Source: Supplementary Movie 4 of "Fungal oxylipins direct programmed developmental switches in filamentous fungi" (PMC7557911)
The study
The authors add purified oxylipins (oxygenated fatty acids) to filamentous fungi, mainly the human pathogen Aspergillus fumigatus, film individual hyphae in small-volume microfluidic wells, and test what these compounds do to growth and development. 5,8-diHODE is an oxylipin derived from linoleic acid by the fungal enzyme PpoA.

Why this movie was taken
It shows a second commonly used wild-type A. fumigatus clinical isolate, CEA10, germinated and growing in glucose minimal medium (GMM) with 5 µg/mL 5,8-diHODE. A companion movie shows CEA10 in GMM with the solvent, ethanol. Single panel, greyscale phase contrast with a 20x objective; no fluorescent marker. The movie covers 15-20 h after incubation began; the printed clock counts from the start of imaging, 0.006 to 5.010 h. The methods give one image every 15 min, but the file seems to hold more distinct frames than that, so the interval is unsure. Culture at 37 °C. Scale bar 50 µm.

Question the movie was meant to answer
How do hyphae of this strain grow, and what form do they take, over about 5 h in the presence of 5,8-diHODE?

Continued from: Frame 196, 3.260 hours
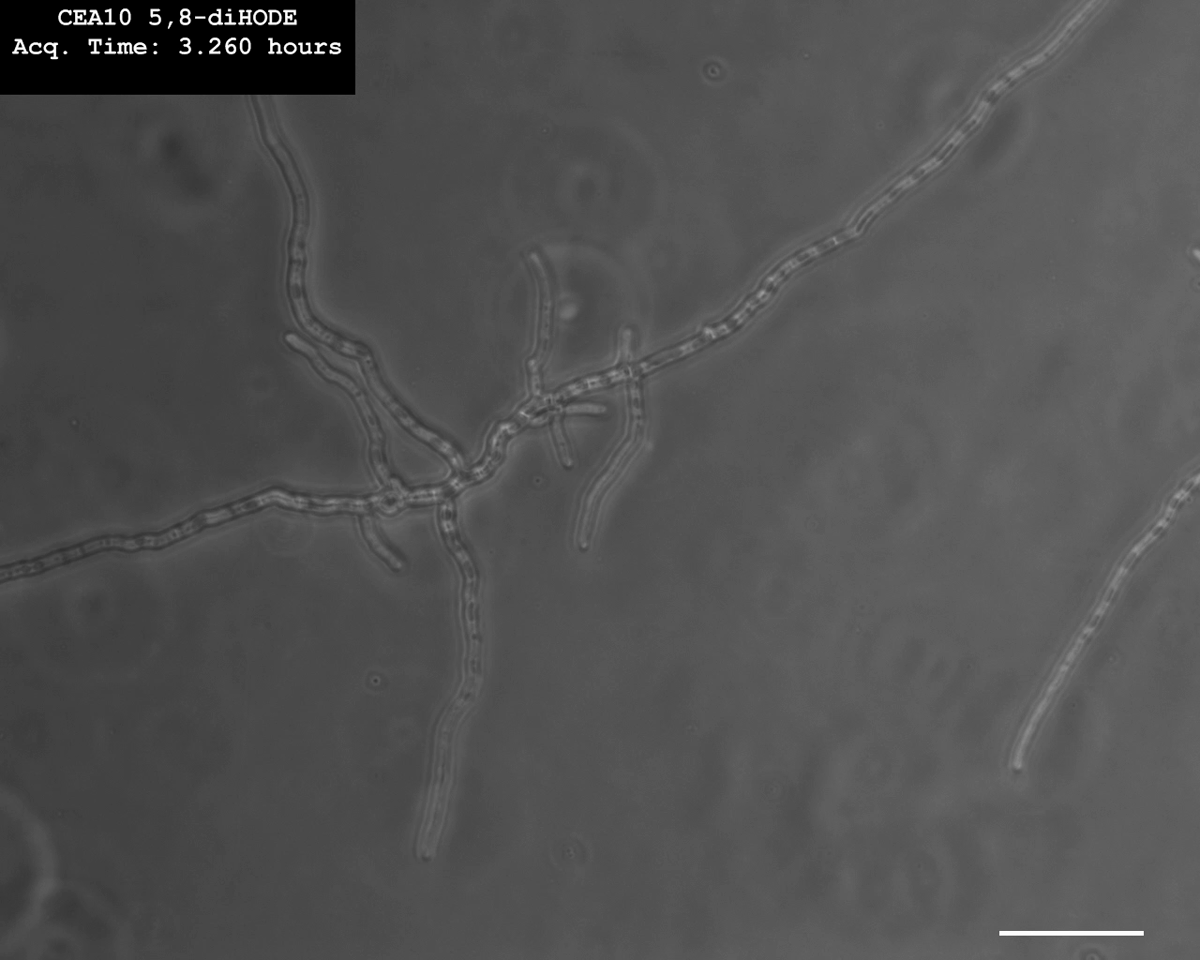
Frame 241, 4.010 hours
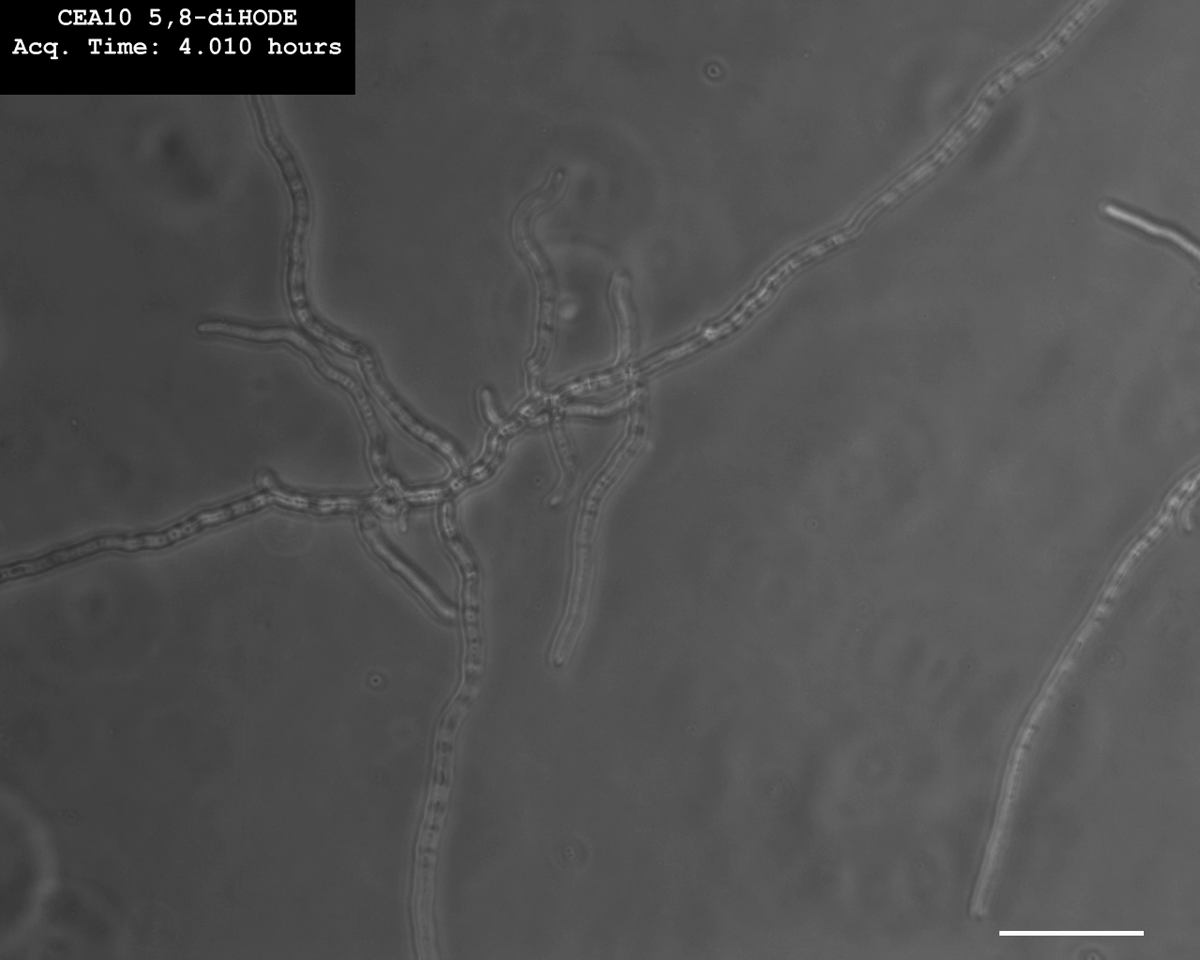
The colony keeps turning old hypha into new growth sites, so 5,8-diHODE has not stopped branch initiation. A bud appears on the main hypha behind the first lateral by 3.51 h and reaches about 12 µm; a knob emerges beside the conidium at the same time, and another, faint at 3.76 h, is clear by 4.01 h on the outer side of the opposite germ tube's bend, perhaps because polarity proteins or thinner wall favour curved regions. The neighbouring hypha also starts a lateral, well behind its tip.

Established tips sustain their pace: the older lateral runs at about 1.1 µm/min until it leaves view, the neighbour at 1.2, and the main hypha's second lateral at 0.9, still accelerating. Younger branches gain roughly 10-26 µm. Another hypha from outside advances about 34 µm into view, heading toward the old main hypha.

Crowding is now producing encounters. The conidial tube turns away from the former bud and gains about 33 µm, weakening any case for fusion there and possibly reflecting avoidance, a known tendency of hyphae within a mycelium (PMC2728830). Two short branches reach or pass close to older ones, but whether they touch, fuse or cross at another depth is unresolved. Dark bodies fill the older lateral's once-smooth segment.

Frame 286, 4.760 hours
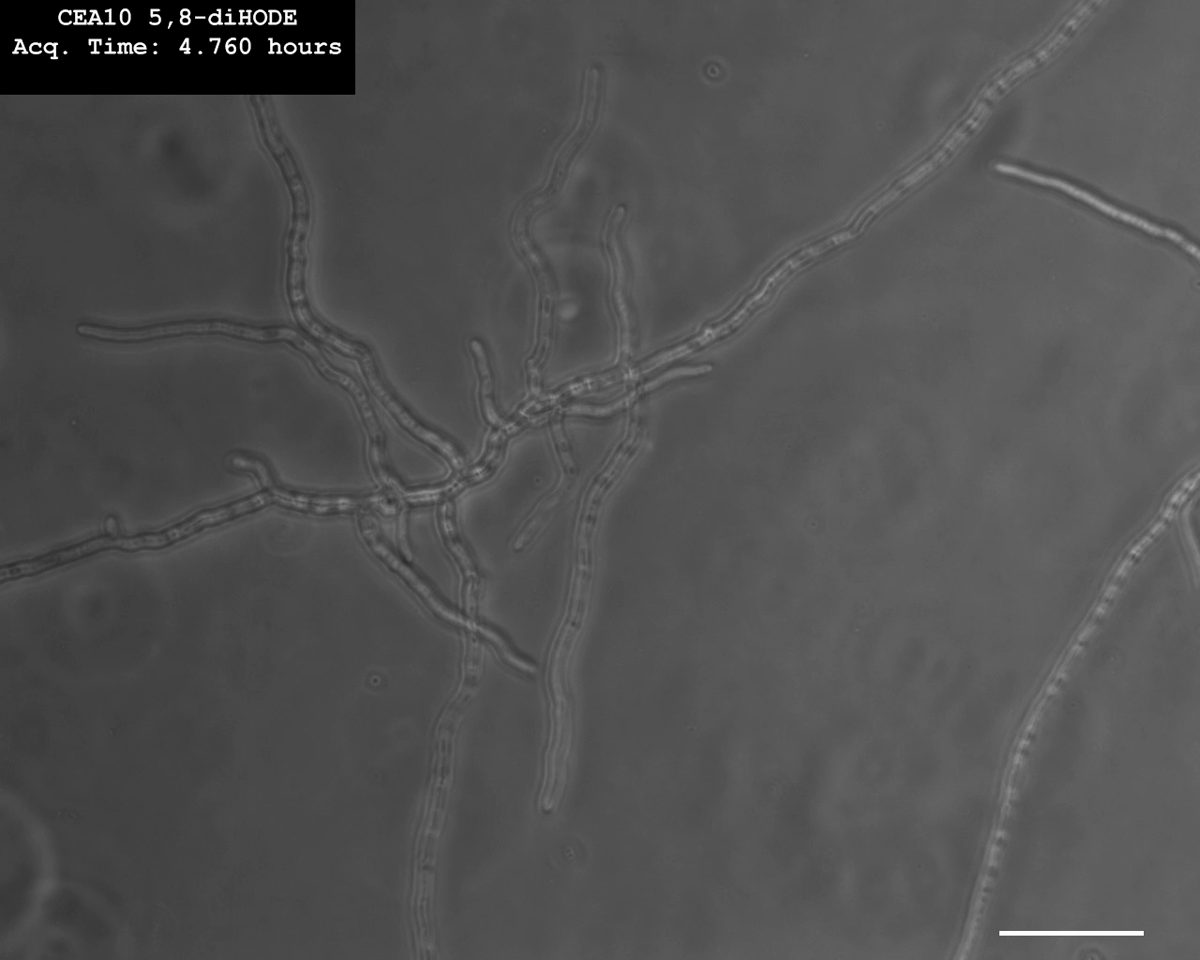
The crowded branches are mostly growing past one another rather than joining. The longer branch beside the conidium reaches the older lateral, emerges beyond it by 4.51 h and ends about 27 µm past the crossing, close to the second lateral. The short branch that had met the second lateral likewise gains about 28 µm on its far side. Continued extension suggests these tips cross at slightly different depths with their secretory apices intact, although phase contrast cannot exclude a brief contact. The knob beside the conidium lengthens about 10 µm until its tip reaches the longer branch, and the hypha entering from outside closes on the old main hypha; neither outcome is settled yet.

Younger axes have become full-speed hyphae: the second lateral reaches 1.1 µm/min and the conidial tube 0.9, while newer branches add roughly 13-23 µm. The knob on the opposite germ tube matures into a branch and bends sharply, and another bud appears further along that tube by 4.76 h, so new polarity sites still form in 5,8-diHODE. Dark bodies fill the neighbour's formerly smooth segment, again consistent with vacuolation behind its tip. Whether this branching exceeds normal requires the ethanol control.

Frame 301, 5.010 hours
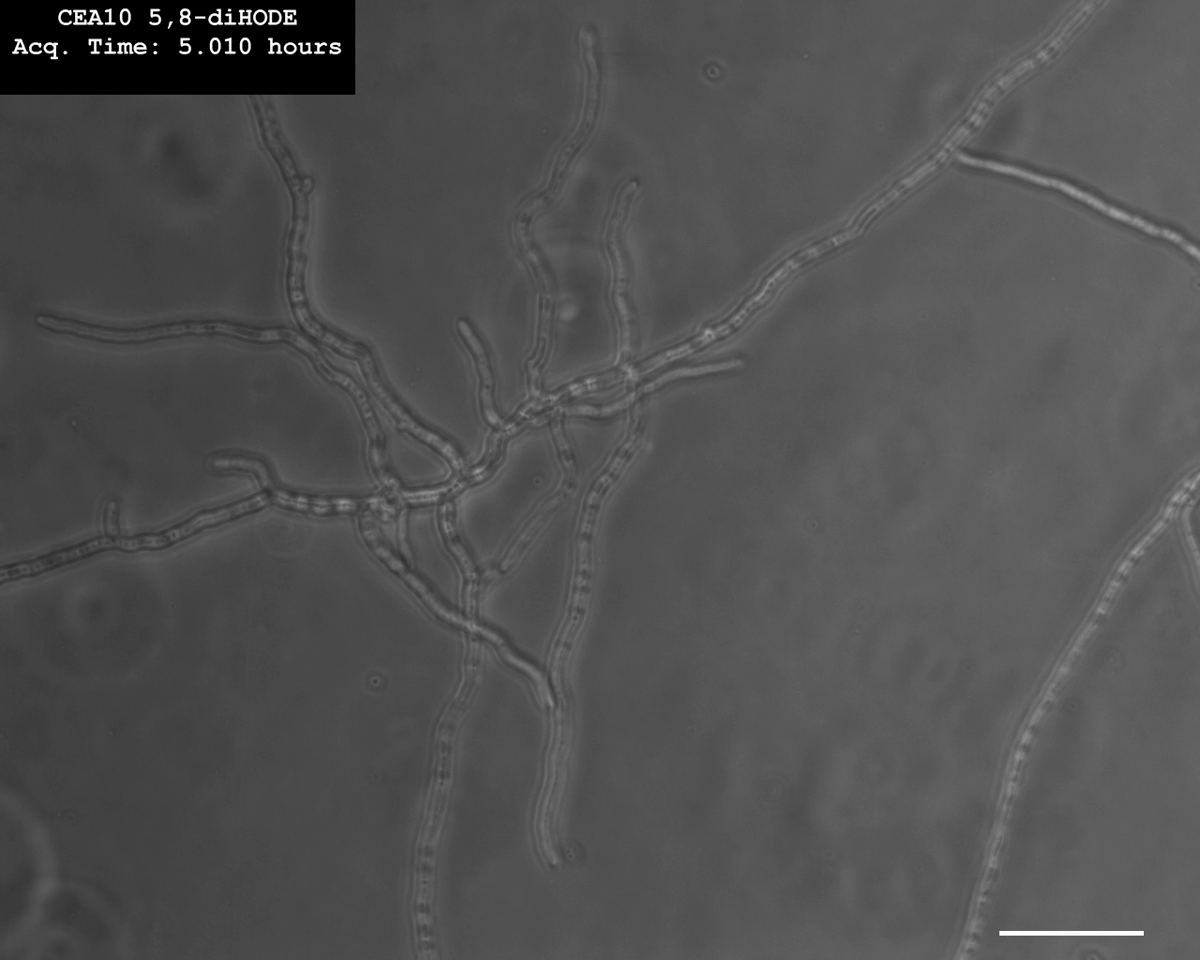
The colony is still extending and branching at the end of the movie, and one encounter now looks different from a simple crossing. As the branch facing the first lateral advances about 9 µm toward the older lateral, that lateral pushes out a short peg of about 7-8 µm, from a slight bump at 4.76 h, and the two meet end to end. The peg arises beside thin cross-lines that may mark a septum. Hyphae can fuse tip to tip or tip to side (PMC2728830), so this could be the start of fusion, or an ordinary branch opening in the same place; no open connection is resolved.

The longer branch beside the conidium reaches the second lateral and bends to follow it instead of clearly crossing; physical deflection or contact guidance could reorient its Spitzenkörper. The knob-derived branch also turns along the branch it reached and gains only a few micrometres, while the tip from outside meets the main hypha after about 15 µm.

The second lateral advances about 19 µm (1.3 µm/min) and the conidial tube about 14 µm (1.0 µm/min), so vesicle delivery still supports fast tips. The newest bud on the opposite germ tube lengthens to about 12 µm, and two fresh bumps appear on the former bud's hypha. CEA10 therefore keeps both fast extension and repeated lateral branching in 5,8-diHODE.

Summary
This *A. fumigatus* colony grows by tip extension and multiplies its tips by lateral branching. Each apex probably receives secretory vesicles through a Spitzenkörper, while fixed bends show that the older hypha no longer elongates. At 0.006 h the conidium carries two opposite germ tubes and two young laterals. By 0.26 h three tips extend at up to 0.9 µm/min, while the older lateral pauses until about 0.5 h. The conidium opens another outlet by 0.51 h, and new sites open almost together along the main hypha from 1.26 h. The main leader speeds up to about 1.1 µm/min before leaving view by 2.76 h. From 2.76 h more sites open on old hypha and around the conidium, so tip number rises without visibly slowing established tips. Young branches accelerate as they mature, the second lateral reaching 1.3 µm/min by 5.01 h. Dark bodies, possibly vacuoles, fill hypha behind advancing tips. Crowded tips cross, deflect or meet other hyphae; in one case a peg from the older lateral meets an incoming tip, but no fusion is demonstrated.

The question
In 5,8-diHODE, CEA10 forms slender, tubular hyphae that extend mostly at 0.7-1.3 µm/min once established, and it branches repeatedly behind its tips. The 0.26 and 2.51 h frames show leader extension. The 4.01 and 5.01 h frames show dense lateral branching near the conidium, including about eight laterals on the old part of the main hypha. I saw no clear tip splitting, sustained swelling or general growth arrest. In the companion ethanol movie, a CEA10 germling with arms of similar length also branches and also fills with dark bodies, but it makes about five clear new branches in 5 h against about eleven here, and its fastest tips run at about 1.4-1.5 µm/min. This agrees in direction with later work, in which 5,8-diHODE increased lateral branching in *A. fumigatus* (PMC11069582). It is still one colony per condition, the treated one began with one more lateral, and many tips leave view, so replicate colonies are needed to establish the effect.

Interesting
The main hypha's visible laterals all arise on hypha present at 0.006 h; roughly 160 µm laid down later remains unbranched in view. Age, septation or apical dominance could restrict new sites. I am confident of the pattern in this hypha, but other axes do branch on newer wall. Septal staining and tagged polarity proteins, mapped against segment age with and without oxylipin, would test this.

Laterals often face each other, at three places on the main hypha. Septa or retained cortical markers might allow paired sites, and thin cross-lines that could be septa lie beside two of them. The pairing is clear but the cause is speculative; septum imaging and comparison with randomly placed branches would help.

At the end the older lateral puts out a peg exactly where a neighbouring branch is arriving, and the two meet end to end. Signalling between them before fusion would explain this, but so would a chance branch at a possible septum. I am confident of the meeting and have low confidence in fusion. Longer filming with a cytoplasmic marker, and a fusion-defective strain, would test it.

